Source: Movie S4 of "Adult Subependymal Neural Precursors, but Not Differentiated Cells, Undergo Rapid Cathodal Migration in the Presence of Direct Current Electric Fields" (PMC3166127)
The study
The authors grow neural precursor cells (stem and progenitor cells) from the subependyma, the region lining the lateral ventricles, of adult CD1 mice. They place neurospheres on Matrigel-coated glass in a chamber, apply a direct current electric field, and track single cells by time-lapse imaging to test whether and how the field affects their movement.

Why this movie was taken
It tests what happens when the field is abruptly removed. The cells are undifferentiated precursors from dissociated neurospheres, kept with EGF, bFGF and heparin; they were plated about 17-20 h before imaging. Single panel, transmitted light, no fluorescent marker, 5x objective. The label "EF On (250mV/mm)" marks the field being applied, with + (anode) at left and - (cathode) at right; "EF Off" marks its removal. Images were captured once per minute; 1 second of video = 15 minutes of real time. No clock or scale bar is visible in the first and last frames.

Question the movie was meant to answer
How do the cells move while the field is on, and does their movement change, or stay the same, after it is switched off?

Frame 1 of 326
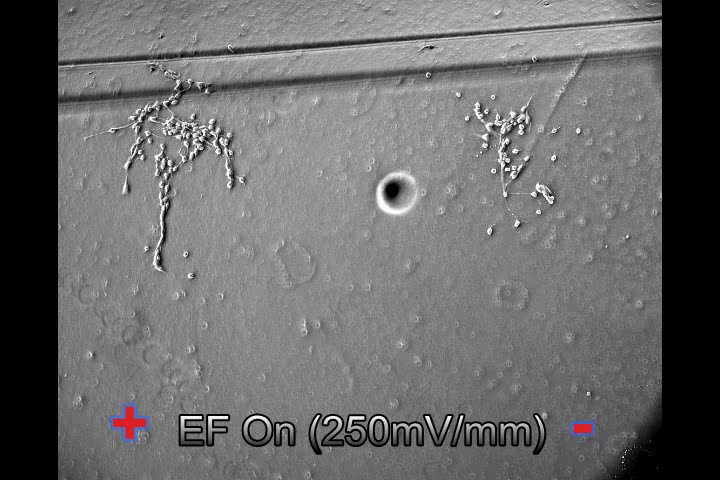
These are adult mouse neural precursors, stem and progenitor cells from the subependyma, crawling out of neurospheres that have spread on Matrigel. The laminin-rich matrix gives their integrins something to grip, while EGF, bFGF and heparin keep them undifferentiated and probably motile. A crawling cell normally pushes out an actin-driven front, adheres, and pulls its body forward with myosin. Without an external cue, that front tends to form and re-form in varying directions.

The applied field offers such a cue: at 250 mV/mm, a cell body about 10 µm long has roughly 2.5 mV across it. In other cell types, fields this strong bias membrane receptors and PI3K signalling toward one side, and so choose where the front forms. Removing the field will test whether cells need it continuously to steer, or to move at all, or whether they keep a memory of it.

At the start, two colonies have already dispersed into loose clusters and branching chains of small, rounded or short spindle-shaped cells, with a few isolated cells nearby. The longest chains run mostly across the anode–cathode axis, so the spread does not yet show an obvious bias to the cathode; it probably reflects outgrowth during the hours after plating. The field is labelled on, but one frame cannot show movement.

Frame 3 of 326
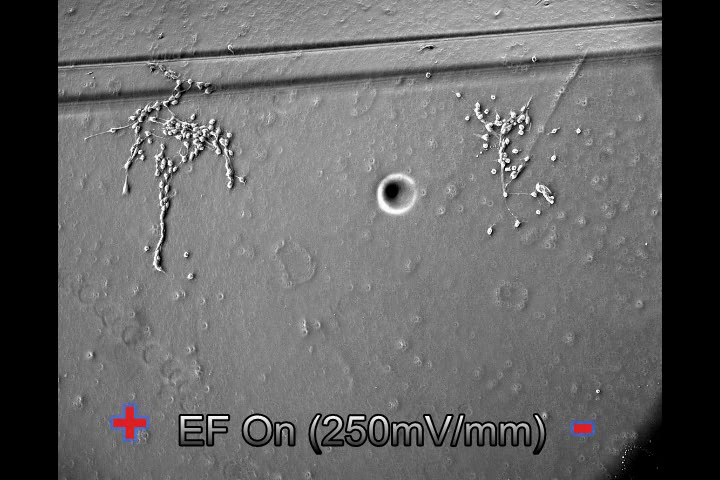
The precursors have not visibly moved. The chains keep their branches and tips, the small cell beside the end of the cathode-side chain of the anode-side colony still holds its place, and isolated cells remain where they were, with no shared shift toward either pole.

This is too early to say that the cells ignore the field. At 15 minutes of real time per second of video, only about one minute has passed. Adult subependymal precursors elsewhere averaged about 0.2 µm per minute without stimulation and 0.8 µm per minute when steered by electrical pulses (PMC4413998), so even a steered cell would have moved only a fraction of its body length, which is hard to see at 5x. The field itself acts on the membrane almost at once, but in other cell types the slower steps, redistributing receptors, building a new actin front and turning over adhesions, take minutes. Any such repolarisation here would be hidden at this magnification, so this interval mainly serves as a positional baseline.

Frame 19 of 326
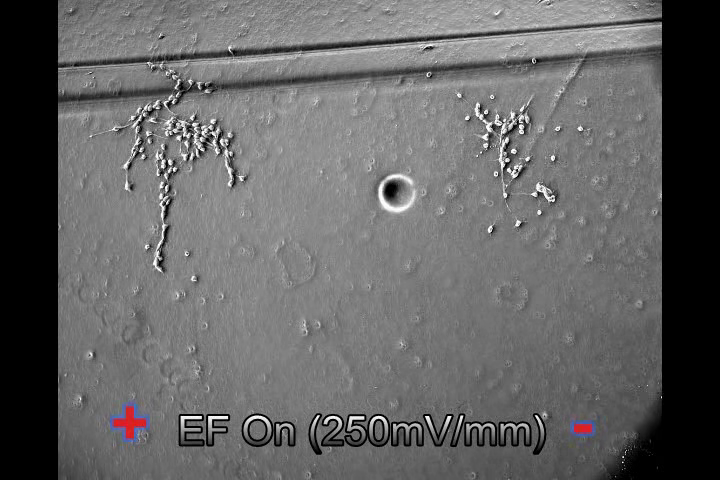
Some precursors are beginning to move toward the cathode, while others hold their place, so the response is small and uneven. Near the tip of the longest chain, one isolated cell has advanced toward the cathode by part of its body length, while its neighbour has barely moved. Two loose cells beside the cathode-side colony have also edged that way, against a stationary substrate. The long process reaching toward the anode has drawn in slightly at its tip, as if it were becoming a trailing end.

This took about ten minutes, long enough for fronts and adhesions to be rebuilt. Probably, protrusion is being favoured on the cathode-facing side while myosin pulls in the opposite side, but neither is resolved here. Cells in the chains have hardly shifted, including the small one beside the cathode-side chain tip, perhaps because contacts with neighbours restrain them. With so few movers, random crawling is not yet excluded.

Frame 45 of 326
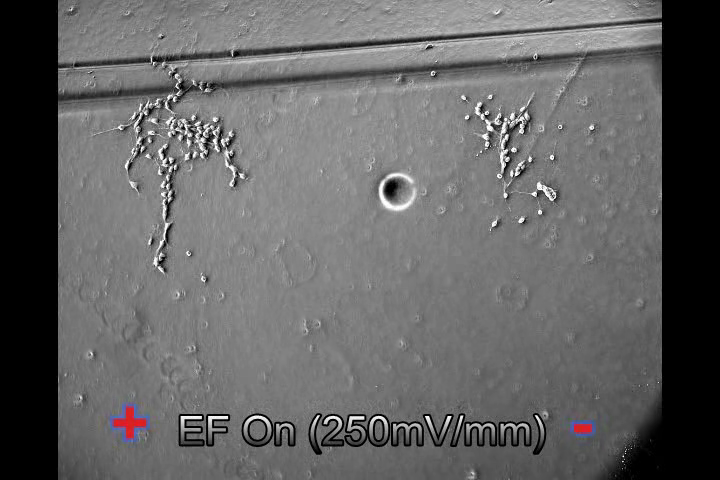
The precursors are now migrating toward the cathode more consistently, which makes purely random crawling a weaker explanation. The isolated cell below the longest chain keeps advancing steadily, by just over one body length in about 16 minutes, and a loose cell on the far cathode side of the other colony covers a similar distance. On that colony's anode-facing edge the outermost cell also shifts cathodeward, inward, by about half a body length, so outward dispersal alone cannot explain the movement; but one cell there stays put and another slips slightly toward the anode. The substrate stays put, arguing against drift.

The steady advance suggests a front repeatedly re-formed on the cathode-facing side, probably through biased receptor and PI3K signalling with actin protrusion, though none of this is resolved here. Speed still differs between cells: the mover's close neighbour barely progresses although it too is free, so contact with neighbours cannot be the only restraint; weak polarisation or strong adhesion might explain it. Most chain cells shift only slightly, but the tip of one short anode-side chain bends and extends cathodeward, showing that an attached cell can respond.

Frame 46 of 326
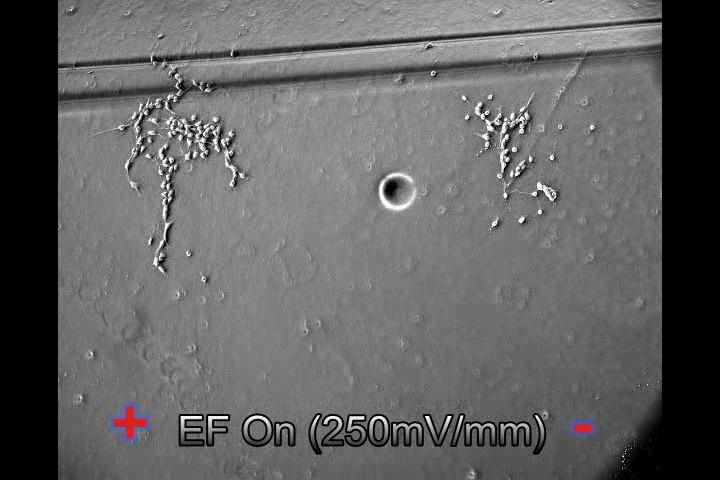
The precursors have not visibly moved in this interval: the isolated cells below the longest chain, the chain-tip cells and the loose cells near the cathode-side colony all hold their places while the field stays on. Less than a minute has passed, and the cathodeward advance in the earlier notes built up over tens of minutes. At that pace, a cell would cover only a small fraction of its body length here, too little to separate from frame-to-frame flicker at 5x.

This is therefore no evidence of a pause or a loss of response. The cells are probably still cycling through protrusion, adhesion and rear retraction, but this interval neither strengthens nor weakens the case for steering by the field.

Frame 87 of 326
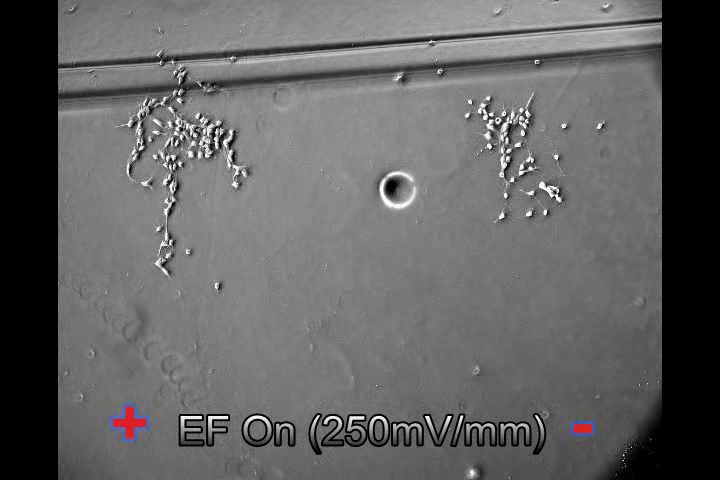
The precursors keep migrating toward the cathode, and the bias now reaches more cells still attached to the colonies. The isolated cell below the longest chain gains between one and two body lengths over about 25 minutes, but unevenly: it first slips across the field axis with hardly any cathodeward gain, then covers about a body length toward the cathode in some seven minutes. Steering probably persists while fronts and adhesions cycle unevenly. Most loose cells around the cathode-side colony also shift cathodeward, whereas the isolated cell's neighbour still barely moves.

Attached cells are remodelling too. The long anode-facing process has drawn in by most of its length, supporting its role as a trailing end, while the short anode-side chain's tip has hooked further cathodeward. Cells in the longest chain have pulled apart, leaving thin processes between them, so traction is probably straining or loosening their contacts. Myosin contraction and adhesion turnover at the anode-facing side could explain the retraction, but neither is resolved here. With the field still on, dependence on it remains untested.

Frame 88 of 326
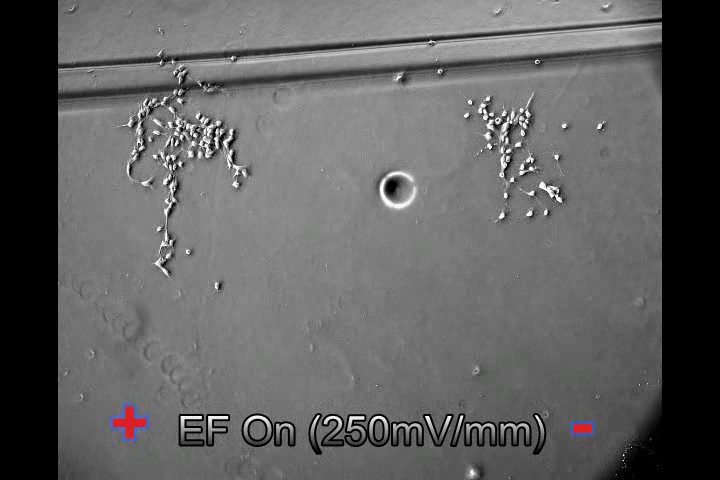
The precursors have not visibly moved: the isolated cell below the longest chain, its slow neighbour, the hooked tip of the anode-side chain and the loose cells around the cathode-side colony hold their places to within frame-to-frame flicker. The thin process between cells in the longest chain also remains intact, so the strain there has not yet broken that contact.

With the field still on and less than a minute elapsed, this is expected for cells whose cathodeward advance builds up over many minutes. Their fronts and adhesions are probably still turning over below what 5x can resolve. The interval therefore shows neither a pause nor a loss of steering, and it leaves the cells' dependence on the field untested.

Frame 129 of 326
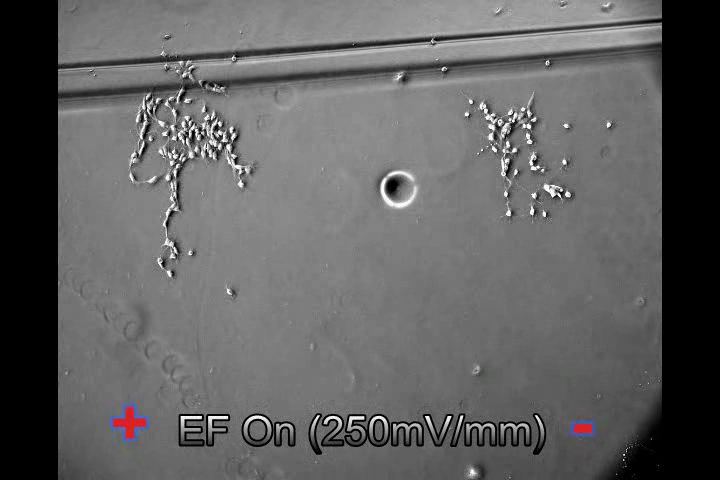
The precursors keep migrating toward the cathode under the sustained field, and traction is now rearranging their chains. The isolated cell below the longest chain stalls briefly, then advances about two body lengths along a slightly oblique path, so the field biases its heading without fixing it. Several loose cells beside the cathode-side colony advance by about one body length, but its outermost anode-facing cells and the isolated cell's neighbour scarcely move.

Within the anode-side colony, a cell facing the anode withdraws its process and draws into the chain, while the hooked chain tip extends cathodeward until it appears to reach the longest chain. At that chain's far end, the last cells round up and their thin link to the rest is no longer visible. Pulling has probably broken it, though it may just be too thin for 5x. Biased actin protrusion with myosin-driven rear retraction would fit, but uneven adhesion probably determines who follows.

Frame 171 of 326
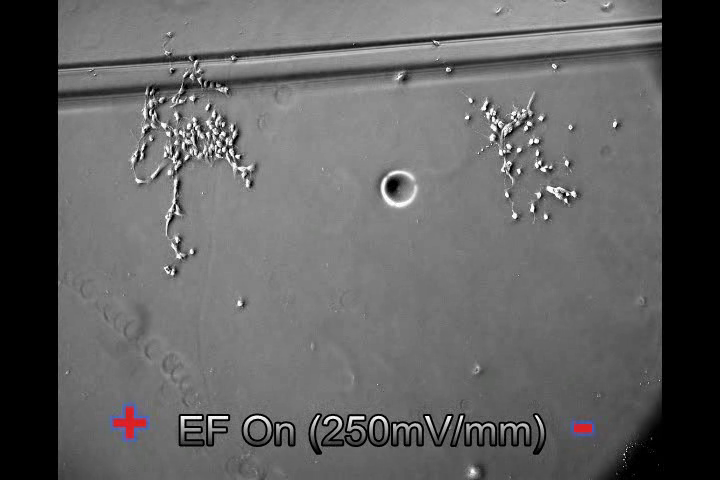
The precursors keep migrating toward the cathode after about 100 minutes of recorded exposure, and the response shows no clear sign of fading: in both colonies about nine in ten of the cells that could be followed gain ground that way. The cathode-side colony is loosening: its free cells on the cathode side each advance by under a body length, and a thin process spanning its lower part disappears as cells there separate. Cell–cell adhesions are probably yielding to traction, although the cells near its anode-facing edge still hold back.

The isolated cell below the longest chain advances unevenly by one to two body lengths, but now moves as far across the field axis as along it. The field therefore biases its heading rather than dictating it; spontaneous front formation or local matrix may supply the rest. Its neighbour remains almost still.

In the anode-side colony, the cathode-facing tip edges forward. Of the longest chain's last two cells, the anode-side one moves cathodeward and bunches against its partner, suggesting that cells cut off from the chain can still respond. Dependence on the field remains untested.

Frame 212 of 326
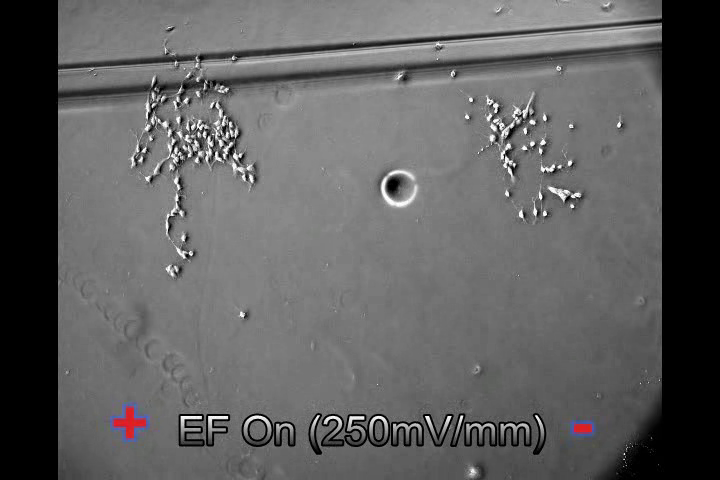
The precursors still drift toward the cathode under the field, though somewhat more weakly than over the previous interval, and their chains are being remodelled. Many free cells of the cathode-side colony advance about half to one body length, including one at its lower edge, while its anode-facing outliers stay put. The isolated cell below the longest chain now travels mostly across the field axis, with little cathodeward gain, so its present path is weak evidence of steering. Spontaneous front formation or local matrix may be outweighing the electrical cue there.

In the anode-side colony, the curved bridge between the short anode-side chain and the longest chain separates partway through the interval. The cell at the bend first keeps a thin process on its anode side, then shortens it and draws in toward the longest chain. Its former partners remain behind as a separate strand. Probably, myosin-driven retraction exceeded the strength of their contact. The cell group near the longest chain's far end is still tethered by a stretched process, yet crawls cathodeward until it touches the isolated cell's slow neighbour, which has hardly moved and now sits at the strand's tip. Some contacts thus tolerate the strain while new ones form.

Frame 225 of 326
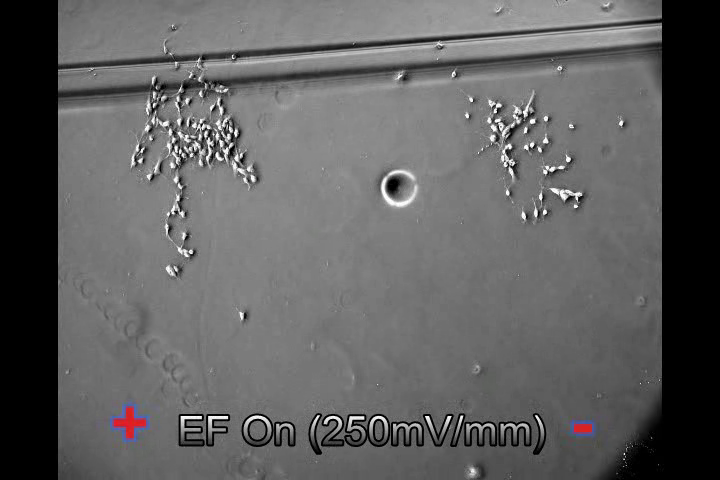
The precursors move only slightly in this short interval, and what shift there is still favours the cathode. A loose cell at the lower edge of the cathode-side colony and the free cell on its far cathode side each gain a fraction of a body length, while most of that colony's core and its anode-facing outliers hold still. At the uneven pace seen so far, about eight minutes is too short to tell a pause from ordinary slow cycling.

In the longest chain, the cell at the bend rounds up and shifts slightly along the strand toward its far end, across the field axis. Contact with the strand is probably guiding it more than the electrical cue. The isolated cell below barely advances but becomes more tapered, perhaps as its protrusions reorganise. The field is still labelled on, so dependence on it remains untested.

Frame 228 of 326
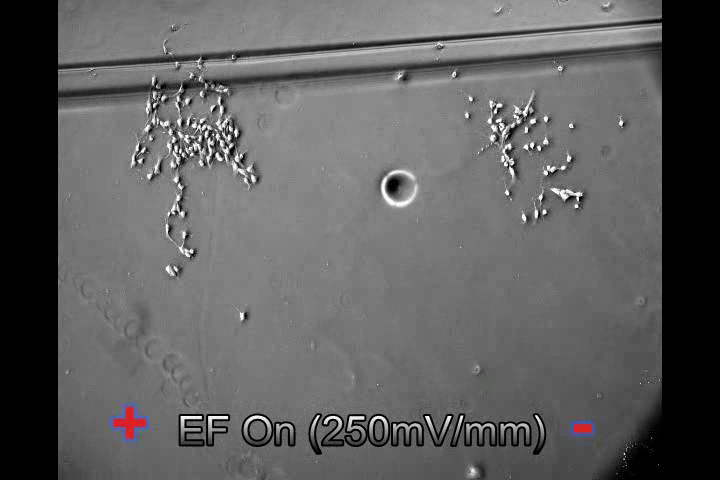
The precursors have not visibly moved: the isolated cell below the longest chain stays tapered and in place, the cells at that chain's bend and far end keep their arrangement, and the three loose cells along the lower edge of the cathode-side colony hold position, one of them still trailing a thin process back toward the colony. No contact visibly breaks or forms.

Only about two minutes have passed, too little for the slow cathodeward advance seen earlier to exceed frame-to-frame flicker at 5x. Protrusion and adhesion turnover probably continue below that limit, so this does not show that the cells have adapted to the field or stopped responding. The field is still labelled on, so these positions mainly give a late baseline for judging what happens when it is removed.

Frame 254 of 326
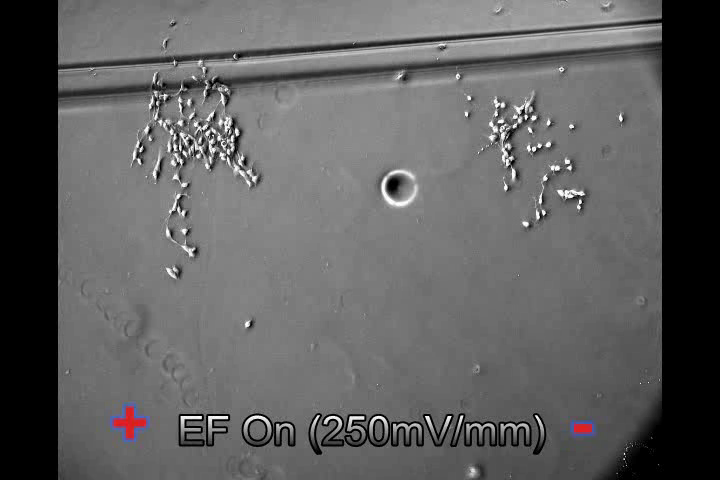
The precursors keep responding unevenly under the field: some free cells gain ground toward the cathode while contacts inside the colonies are remodelled. The isolated cell below the longest chain advances obliquely by about one body length in some 16 minutes, gaining about half a body length toward the cathode while moving further across the axis. Electrical bias therefore still seems to combine with spontaneous front formation or local matrix cues.

In the cathode-side colony, the compact group on its lower cathode side draws in its anode-facing edge by more than its cathode end advances and flattens into a short bar along the field axis, consistent with myosin-driven rear retraction. The lower-edge cell instead moves across the axis, and the anode-facing outliers stay put.

Near the base of the longest chain, a cell rounds up and shifts cathodeward, and its link to the strand beyond is no longer visible, so tension has probably loosened that contact. The pair left from the broken bridge also loses its thin link to the longest chain, then stretches mainly across the axis while edging cathodeward by a fraction of a body length, so losing its contacts has not stopped it moving.

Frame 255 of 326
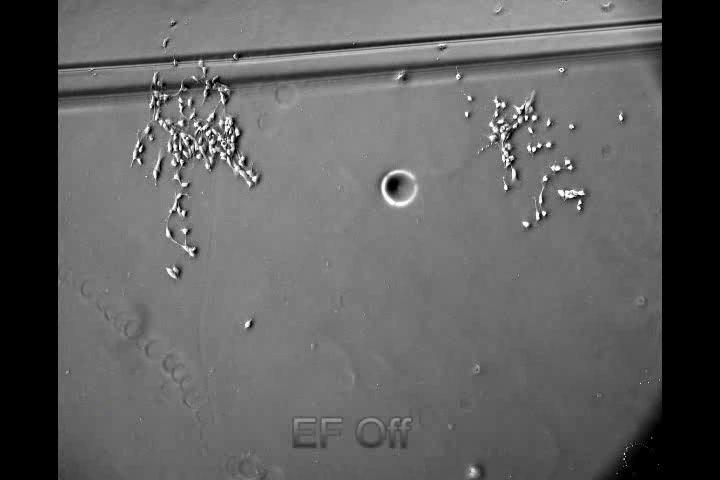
The precursors have just lost their electrical cue, as the label switches to "EF Off", but they have not visibly moved. The isolated cell stays tapered and in place, the longest chain keeps its thin links, and the compact bar of cells in the cathode-side colony is unchanged. The lack of a jump shows that switching the field off did not itself dislodge the cells or shift the substrate.

The voltage across each cell should collapse almost at once, whereas any receptor asymmetry, actin front and adhesions it had biased would probably take minutes to relax. If steering needs continuous input, cathodeward bias should now fade while crawling continues; if the field also drives motility, cells should slow too; if polarity is remembered, the drift should persist. Less than a minute after the label changes, these cannot be told apart.

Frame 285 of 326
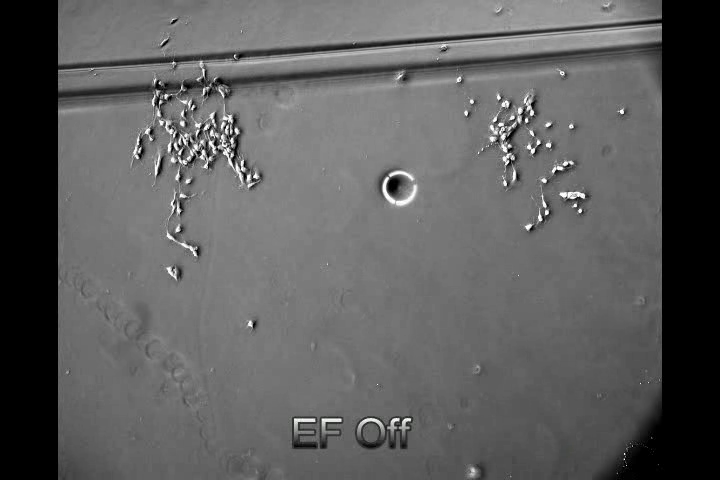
The precursors are still active about 18 minutes after field removal, but they lose their shared cathodeward bias. Averaged over the cells that could be followed, the drift continues for roughly the first five minutes after the label changes and then falls to about zero. The isolated cell below the longest chain edges only a fraction of its body length toward the cathode and changes from tapered to a more angular shape. In the longest chain, a small side cell instead moves gradually toward the anode and joins the strand, while a cell above it extends a thin process toward the cathode. Around the cathode-side colony, loose cells make only small shifts in mixed directions, and the compact bar packs tighter.

Continued remodelling argues against the field being needed for all motility. Its loss probably lets receptor and PI3K asymmetry relax, so fronts again form according to internal fluctuations, matrix and neighbours, though none of this is resolved. The short lag resembles Dictyostelium, where cells move randomly about six minutes after a field is removed and actin polarity is lost within about nine (PMC7500600). This favours loss of steering, after a brief memory, over lasting memory. The cells also travel somewhat less far in each few minutes than before, so mild slowing is likely.

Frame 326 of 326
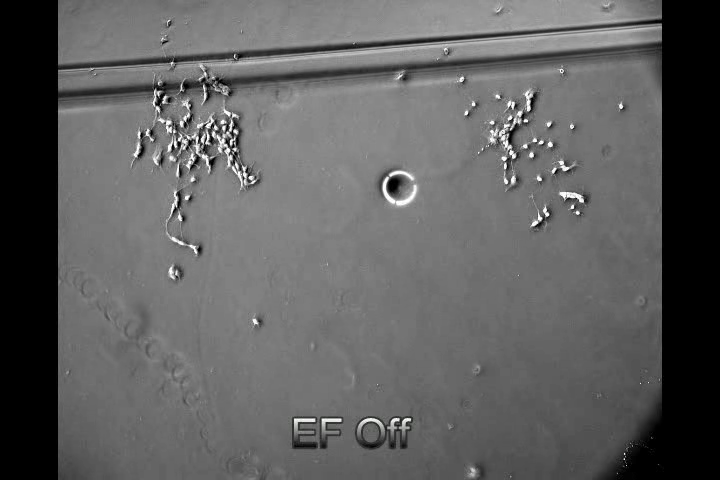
The precursors stay motile about 43 minutes after field removal, but no longer advance together. Around the cathode-side colony, most loose cells make only small, mixed shifts, with no average gain toward either pole, and a lower strand contracts into a compact cluster. Across the groove from the anode-side colony, an elongated cell rounds up and edges toward the anode. In the longest chain, the side cell that had joined now moves along the strand toward the colony, while the cell that extended a cathodeward process withdraws it and rounds up slightly apart. The isolated cell gains about half a body length obliquely toward the cathode, and cells of the anode-side colony on average still creep that way, at well under half their field-on pace. Some residual bias remains possible, but that colony's own rearrangement could also cause it.

This supports steering needing a continuous field while crawling does not. Front selection probably reverts to internal fluctuations, neighbours and matrix, with myosin still retracting processes. Over a few minutes at a time the cells still cover most of the distance they did under the field, so lost direction, more than lost speed, explains the smaller net gains.

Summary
Adult mouse neural precursors crawl on Matrigel, alone or in chains. Such cells normally cycle through actin protrusion, adhesion and myosin-driven retraction; the field probably biases where the front forms, perhaps through receptors and PI3K, though no molecules are visible here. Times use the stated 15 minutes per second of video, which makes each frame 0.6 minutes, so the field is on for about two and a half hours and off for about 43 minutes.

The first minute showed no movement. By about 10–26 minutes (frames 19–45), free cells, and some attached ones, were shifting toward the cathode, including the outermost cell on one colony's anode-facing edge, which argues against simple dispersal. The shared drift was strongest at about 80–100 minutes, when most cells that could be followed gained ground. By frame 254 the isolated cell below the longest chain had gained roughly six body lengths cathodeward, unevenly, while its neighbour barely moved until chain cells crawled up and touched it. Traction meanwhile probably drew in anode-facing processes, stretched chains and separated cells; late in exposure, cathodeward gains shrank but did not stop.

The label changed to field off at frame 255. The average drift persisted for about five minutes and then fell to near zero. Over the remaining time cells still crawled, rounded, retracted and regrouped, but in mixed directions, as if internal fluctuations, neighbours and matrix again chose the front.

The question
With the field on, responsive precursors migrate toward the cathode, with variable speed and heading (frames 1, 46 and 171). After removal, movement continues but its shared direction is lost within minutes (frames 255, 285 and 326): one cell edges anodeward, the free cell far on the cathode side moves only across the axis, as it had begun to before removal, and the isolated cell keeps a small cathodeward gain.

The movie supports steering that depends on continuous field and crawling that does not. Displacement over three minutes falls by only about 15%, so slowing is mild beside the loss of direction, although position noise may hide some of it. In the study's separate no-field movie, cells crawl without net drift along the same axis. The off period is short, the moment of removal is known only from the label, and cells of the anode-side colony keep a weak cathodeward creep that the movie does not explain.

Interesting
1. Cathodeward gain fell before removal: across both colonies it dropped from its peak at 80–100 minutes to roughly half by 110–150, though most cells still gained. In the study's movie of continuous exposure, drift stayed level for about three and a half hours, so general adaptation is unlikely; crowding, local matrix or a weakening field in this chamber are possible. Confidence is good for the fall, low for its cause. Monitor current during longer exposure, and reverse the field late to test responsiveness.

2. Neighbouring free cells differed strongly: one migrated while the other scarcely moved. Stem versus progenitor identity, cell-cycle stage or adhesion could explain it. I am confident of the difference, not its cause. Image lineage and cell-cycle reporters during exposure, then stain the tracked cells.

3. Chains stretched and separated under the field, and some freed cells still moved cathodeward, so steering forces may compete with cell–cell adhesion. Separation is fairly certain, although links too thin for 5x may persist; field causation is uncertain, since chains also remodelled after removal. Compare breakage with and without field at higher magnification, block N-cadherin, and measure traction.

